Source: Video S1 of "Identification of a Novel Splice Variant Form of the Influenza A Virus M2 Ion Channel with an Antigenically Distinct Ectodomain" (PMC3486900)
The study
The authors work on segment 7 of influenza A virus, which encodes the M2 ion channel, a membrane protein. They compare M2 with M42, an M2-related protein that has a different N-terminal ectodomain but is otherwise the same, including the transmembrane domain.

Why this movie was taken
To follow both proteins in the same living cells. A549 human lung adenocarcinoma cells, not infected with virus, were transfected at the same time with two plasmids, M2-GFP (green) and M42-mCherry (red), and imaged unfixed 16 h later at 37°C in CO2-independent medium on a Leica SPE confocal microscope. This is a single panel with the green and red channels merged; yellow or orange means both signals overlap. The related still figure is described as single optical slices. No other structure is labelled. Scale bar 25 µm. There are 45 frames; the time between frames is not stated and no clock is printed.

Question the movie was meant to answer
Where in the living cell is each of the two proteins found, how do their distributions compare, and how does the signal behave over time?

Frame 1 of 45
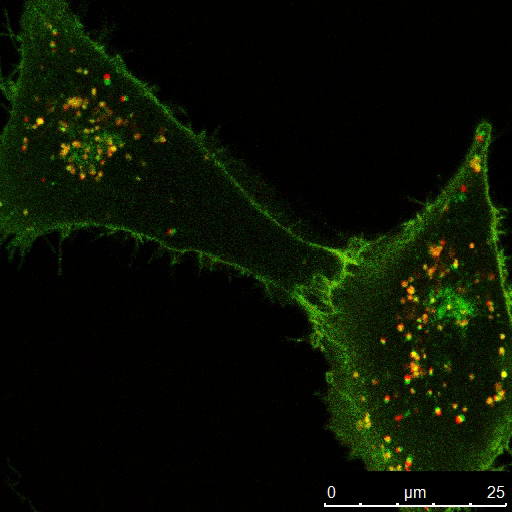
Two A549 cells are making both proteins and sorting them differently along the secretory and endosomal membranes. M2 is a tetrameric proton channel; from other work, it is made in the ER, passes through the Golgi and reaches the plasma membrane, where influenza buds, and its channel activity can raise trans-Golgi pH (PMC5165196). M42 keeps the same transmembrane domain, so a difference in location would point to the ectodomain, although the two fluorescent tags also differ. With no other viral proteins present, the movie tests where the host cell sends each one.

At this moment M2-GFP outlines the cell surface, including the fine protrusions and the folded contact between the cells, so much of it has been exported. It also fills a juxtanuclear patch, probably Golgi. M42-mCherry is concentrated in vesicle-like puncta, many clustered in and around that patch and mostly also carrying M2-GFP. It outlines the same surface faintly, at roughly a quarter of its vesicle brightness, against about two thirds for M2. At matched M2 brightness, the surface shows more M42 signal than the Golgi-like patch, so GFP bleed-through is unlikely to explain it all: some M42 probably reaches the plasma membrane. The puncta are probably endosomes, lysosomes or post-Golgi carriers, but no marker identifies them. Acidic lumens could dim GFP more than mCherry if the tags face inward (PMC6032295), skewing the ratio.

Several puncta show the two signals side by side, in differing directions: either the vesicles moved between channel scans, or the proteins occupy separate, adjoining compartments. Later frames should help decide.

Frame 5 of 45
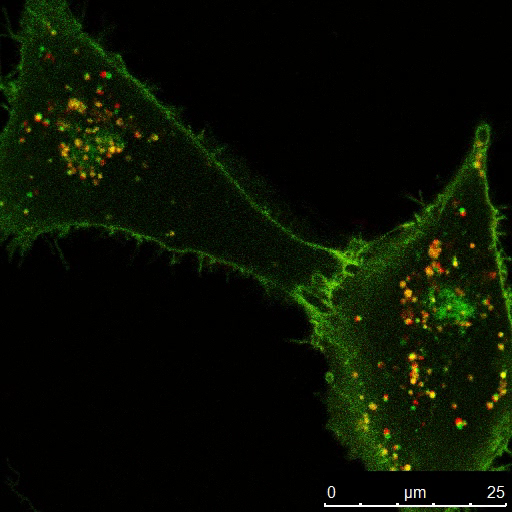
Both cells keep the same sorting pattern while individual vesicles move within it. M2-GFP still lines the plasma membrane and fills the probable Golgi, where M42-mCherry remains sparse, so M42 is either passing through quickly or present there at low levels.

The vesicles differ in mobility. Clusters beside the Golgi and a row along the far edge of the right cell largely hold position, probably tethered or confined. Others, more scattered, shift from frame to frame, and those at the tip of that cell's protrusion now line up in its neck, leaving the tip nearly empty. Microtubule motors are a likely driver, though no track is visible.

This motion favours the between-scan explanation for the paired signals: stationary vesicles overlap well, whereas in mobile ones M2 and M42 separate, swap sides and sometimes realign. Many pairs are therefore probably single vesicles carrying both proteins, although separate compartments or subdomains that rotate together are not excluded.

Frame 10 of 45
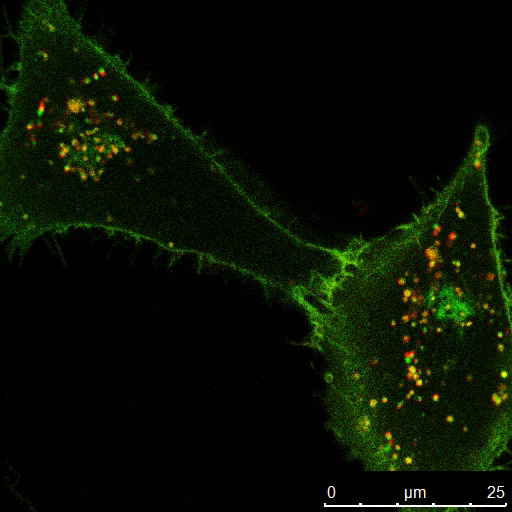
Vesicles carrying both proteins keep being moved and regrouped, while the membranes they serve hold steady. In the right cell, two vesicles now sit apart from the cluster above the Golgi, toward the protrusion. One appears to pull away from the cluster's upper edge over the preceding frames and carries both proteins at similar brightness. The other brightens out of a diffuse M42 haze, so it probably entered from another optical plane, and it is M42-rich even where its two signals coincide, so carriers differ in their load. Along the far edge, the lower part of the row has gathered into a tight group while the vesicles above it barely move, so only part of that row is firmly held. Short runs and pauses on microtubules, with vesicle-to-vesicle tethering, would probably explain this; no fusion can be resolved.

A vesicle low in the right cell appears to show M2 and M42 split, then merged, split again and now overlapping, which strengthens the view that one moving carrier holds both. The stretched, two-part signal in the left cell probably marks a faster run, though a tubule is possible.

M42 still does not build up in the M2-rich Golgi patch, and its faint surface outline is unchanged, so this traffic produces no visible net redistribution.

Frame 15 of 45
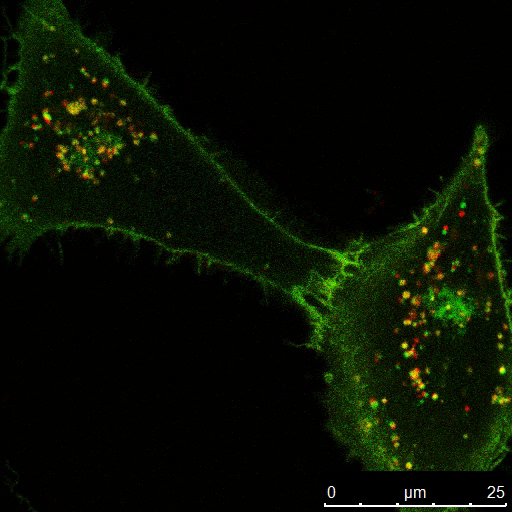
Both proteins are still riding the same moving vesicles, with no net shift between compartments. The stretched signal in the left cell has given way to a compact vesicle in which M2 and M42 largely overlap, so a brief fast run explains it better than a lasting tubule, though a retracting tubule would look similar. In the right cell, vesicles between the Golgi-side cluster and the protrusion now show M2 and M42 about 1 µm apart, while one closer to the cell margin passed from split to overlapping as it slowed. That fits motor-driven bursts and pauses, probably on microtubules; nothing shows that it docked or fused.

Vesicles caught in motion therefore give unreliable M2-M42 ratios in a single frame; only those whose signals coincide can be compared. A lone M42 spot low in this cell could be an M42-only carrier, or one that left focus between scans.

M2 still dominates the surface and probable Golgi, with M42 only faint at the surface.

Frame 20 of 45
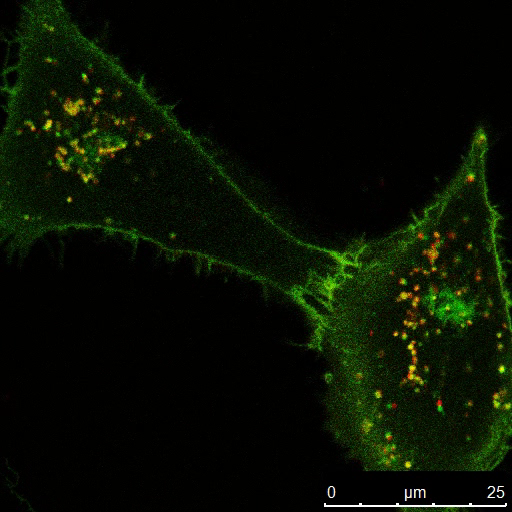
Vesicles carrying both proteins are travelling in sustained directed runs as well as short shifts, which points more firmly to motor transport. Low in the left cell, what is probably one vesicle advances about 5 µm parallel to the cell margin toward the interior, covering up to about 1.4 µm between frames. While it runs, M42 sits about half a micrometre ahead of M2; when it slows, the two overlap again. That is what one carrier would show if M2 were imaged first and M42 shortly after, so the M42 side probably points along the direction of travel.

In the right cell, below the Golgi-side cluster, another pair slips downward with M42 leading, then its M2-M42 order flips as it starts back. A vesicle reversing on its track, with kinesin and dynein in competition, explains this better than a two-part vesicle rotating, which remains possible.

Nearby vesicles have drawn into a chain beside the nucleus, perhaps along a shared microtubule. Where I noted a lone M42 spot, a vesicle now carries both proteins, making an M42-only carrier less likely.

M42 still does not accumulate at the surface or in the M2-rich Golgi patch.

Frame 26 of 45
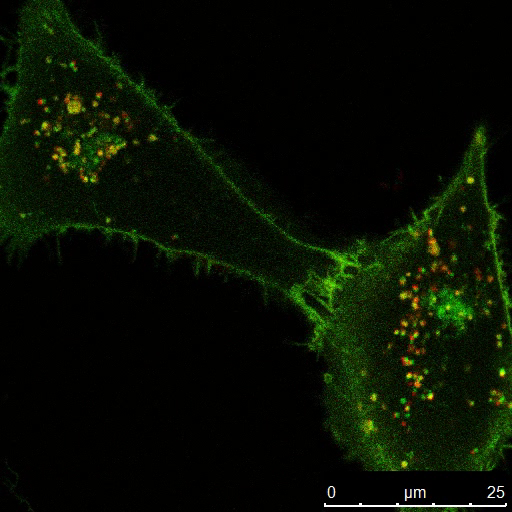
Motor transport is now probably drawing peripheral vesicles into the interior of the right cell. A group near its lower margin disappears as paired M2-M42 signals, M42 mostly ahead, advance about 4 µm toward the nuclear-side chain, stepping inward at uneven speed. The likeliest driver is dynein on microtubules, although individual vesicles cannot be followed with certainty. The pair whose order had flipped separates sideways, drifts about 2 µm toward the chain's lower end with M42 again leading, and then overlaps. A single vesicle changing course explains this better than rotating subdomains, since the order follows the motion.

The chain loosens, and many of its vesicles show split signals together, suggesting that a shared track shifted or that several vesicles ran at once. In the left cell, a lobed cluster becomes a rounder body about 2 µm wide that carries both proteins; tight packing and fusion look alike here.

Vesicle M42 has dimmed by about a fifth since the start while vesicle M2 has not. The decline is gradual and also affects surface M42, so mCherry bleaching is a simpler reading than loss of M42 from the vesicles. M42 remains mainly vesicular, while M2 also keeps its surface and probable Golgi pools, so this inward traffic leaves the overall sorting unchanged.

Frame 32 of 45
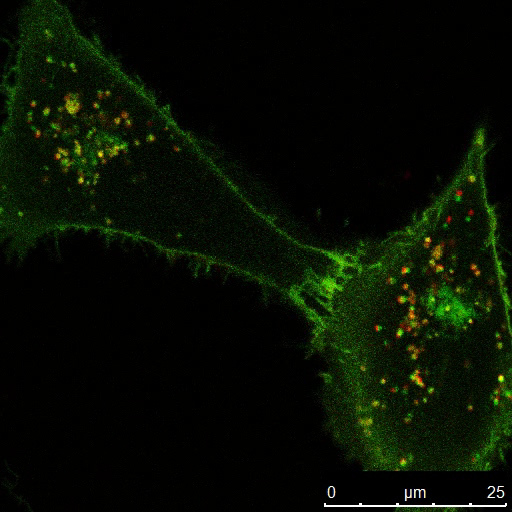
Vesicles in the right cell now travel outward as well as inward, so the inward draw I described was probably one phase of two-way traffic. The protrusion gains carriers until three M2-M42 pairs occupy it, each split by about 1 µm or less with M42 toward the tip. All three have just shifted tipward since the previous frame, the fastest by more than 1 µm, which matches M42 marking the leading side. A vesicle beside them overlaps well, which rules out general channel misalignment. The shared order suggests several carriers moving the same way along parallel microtubules, probably by kinesin, though some may have entered from other focal planes.

The nuclear-side chain breaks into separate clusters. Its lower vesicles fan sideways, then thin out, and another spot ends up about 3 to 4 µm off the chain toward the cell contact. Vesicles probably switch motors or tracks there, so membership of the chain changes from frame to frame.

In the left cell, the rounded body carrying both proteins persists but stays grainy, so packing versus fusion is unresolved. At the folded contact, a gap between the two cells has widened to about 1 µm², probably by membrane or adhesion remodelling, though a small focus change could also reveal it. M2 holds its surface and Golgi-like pools; M42 still accumulates in neither.

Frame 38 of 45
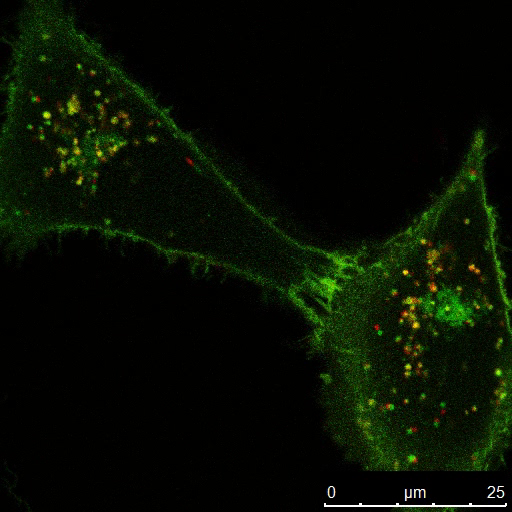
Vesicles carrying M2 and M42 are probably being redistributed from the nuclear-side chain of the right cell toward its lower region. The chain first re-forms as a nearly continuous row, then contracts into clusters while several split pairs appear roughly 4 to 8 µm beyond its lower end. The row returned in the same place, so although vesicles come and go, a lasting microtubule path or the nuclear edge probably guides them.

Neighbouring pairs now show different, even opposite, M2-M42 orders, as expected if carriers travel in different directions during one scan. The pair toward the cell contact changes order, overlaps and splits again almost in place; short back-and-forth steps would do this, and rotation remains possible. The protrusion loses most of its carriers, by transport or loss of focus.

In the left cell, a vesicle creeps along the upper margin, away from the Golgi-like patch; its M42 signal then stretches on the patch side of M2, so it has probably turned and begun a faster inward run.

M2 still marks the surface and Golgi-like patch strongly, M42 the surface only faintly.

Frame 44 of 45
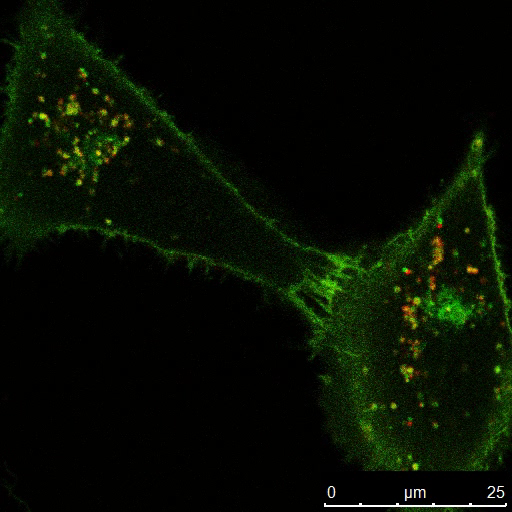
Carriers bearing M2 and M42 keep moving both ways around the right cell's nuclear-side chain, and an excursion now looks reversible. The split pair toward the cell contact leaves its pause, advances about 3.5 µm to the chain and merges into it. Its M2-M42 order appears to flip on the way, which suggests brief reversals; the order reports motion within one scan, not net direction. Meanwhile a vesicle at the top of the Golgi-side cluster probably moves about 3 µm toward the protrusion with M42 on its outward side, then slows and flips so that M42 faces the cluster, as if starting back.

The chain's lowest vesicles pack into a tight group, while several lower-region pairs disappear or come to overlap as they pause. Tethering and loss of focus are both plausible. The left cell's rounded body persists, and its stretched M42 signal does not.

Through all this exchange, M2 retains its surface and Golgi-like pools and M42 builds up in neither. The difference therefore looks like maintained sorting, with shared vesicles in constant motion, although the movie cannot show whether ectodomain or tag causes it.

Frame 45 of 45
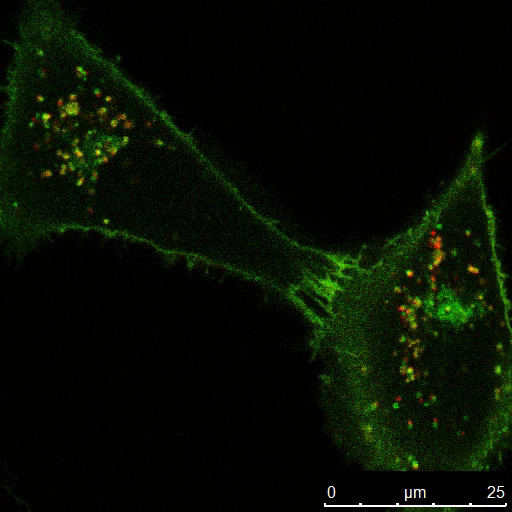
In this last interval the carriers of M2 and M42 switch between pausing and running, while the sorting of the two proteins stays put. The vesicle I placed on its way toward the right cell's protrusion now sits nearly 1 µm back toward the Golgi-side cluster, still split by over 1 µm, so its outward trip has probably reversed. Between that cluster and the cell contact, a split pair comes to overlap, as expected when one carrier pauses. Below the nuclear-side chain, the opposite happens: two overlapping vesicles split with M42 nearer the chain, and a neighbouring pair flips to the same order almost in place. Inward runs along microtubules would explain this, but the small displacements could also be rotation.

M2 still holds the surface and Golgi-like patch, and M42 remains mainly vesicular. The two proteins thus share mobile carriers but keep different steady distributions; the carriers' identity and the cause of the difference remain unresolved here.

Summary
Two A549 cells send M2 and M42 into a shared set of mobile vesicles, yet hold them in different overall distributions. At frame 1, M2-GFP lines the plasma membrane and fills a juxtanuclear, probably Golgi, patch; M42-mCherry is mainly in puncta, with only a faint surface outline. About 65 to 75% of M42 puncta have an M2 peak within 0.4 µm, against about 9% expected by chance. They are probably endosomes, lysosomes or post-Golgi carriers.

The vesicles pause, run and sometimes reverse, probably on microtubules. Around frame 20 one probably travels about 5 µm. Frames 20-26 suggest inward traffic in the right cell and frame 32 outward traffic too. Its nuclear-side chain breaks up, re-forms and fragments again by frame 38. Vesicles overlap well when still and split when moving, with M42 ahead in almost nine of ten isolated moving pairs. This is best explained by one carrier imaged first for M2 and then for M42; rotating subdomains would not keep M42 in front.

The same sorting persists at frame 45, so this looks like a maintained distribution rather than a visible wave of export. Frame intervals are unknown, so no speeds can be given.

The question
The movie answers this for two cells. M2 occupies the surface, a Golgi-like patch and vesicles. M42 is mainly in vesicles, and much weaker in the patch and at the surface. Its faint outline follows the margins of both cells, their protrusions and the contact throughout, and exceeds the M42 signal of equally M2-bright Golgi, so bleed-through alone is an unlikely cause and low surface delivery of M42 is probable. Over time, vesicles move and regroup while the overall distributions hold (frames 20-45). M2 stays nearly constant in vesicles and Golgi-like patch, whereas M42 fades gradually, by about a fifth per detected vesicle; mCherry bleaching is the simplest reason. The movie does not identify the compartments, show the route by which either protein arrived, or separate ectodomain effects from tag, expression or pH effects.

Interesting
1. The left cell's M2-M42 cluster is already fairly round at frame 10 and shifts toward M2 by frame 45. Its M42 falls by about a quarter, close to the vesicle average and so probably bleaching, but its M2 rises by about a fifth, mostly before frame 20, while M2 in other vesicles does not. Vesicles joining it, tighter packing, better focus or rising luminal pH could explain the gain. Confidence is moderate for the gain, low for the cause. Swapped tags, a bleaching control, LysoTracker and electron microscopy would test it.

2. A punctum that carries both proteins stays in the right cell's Golgi-like patch in all 45 frames, keeping within about half a micrometre. It could be a tethered vesicle or a Golgi exit site containing M42. Its persistence is fairly certain, its identity not. Golgi and endosome markers with z-stacks would distinguish these, and photobleaching would test exchange.

3. At the folded contact, a gap between the cells widens from barely resolvable at the start to about 2 µm² by frame 43, while the left cell's lower margin shows fewer M2-lined protrusions. Adhesion or actin may be remodelling, possibly from imaging stress, though focus drift could hide protrusions or reveal the gap. Confidence is moderate for the contact, low for protrusion loss. Z-stacks with an actin reporter in untransfected and low-light controls would test this.

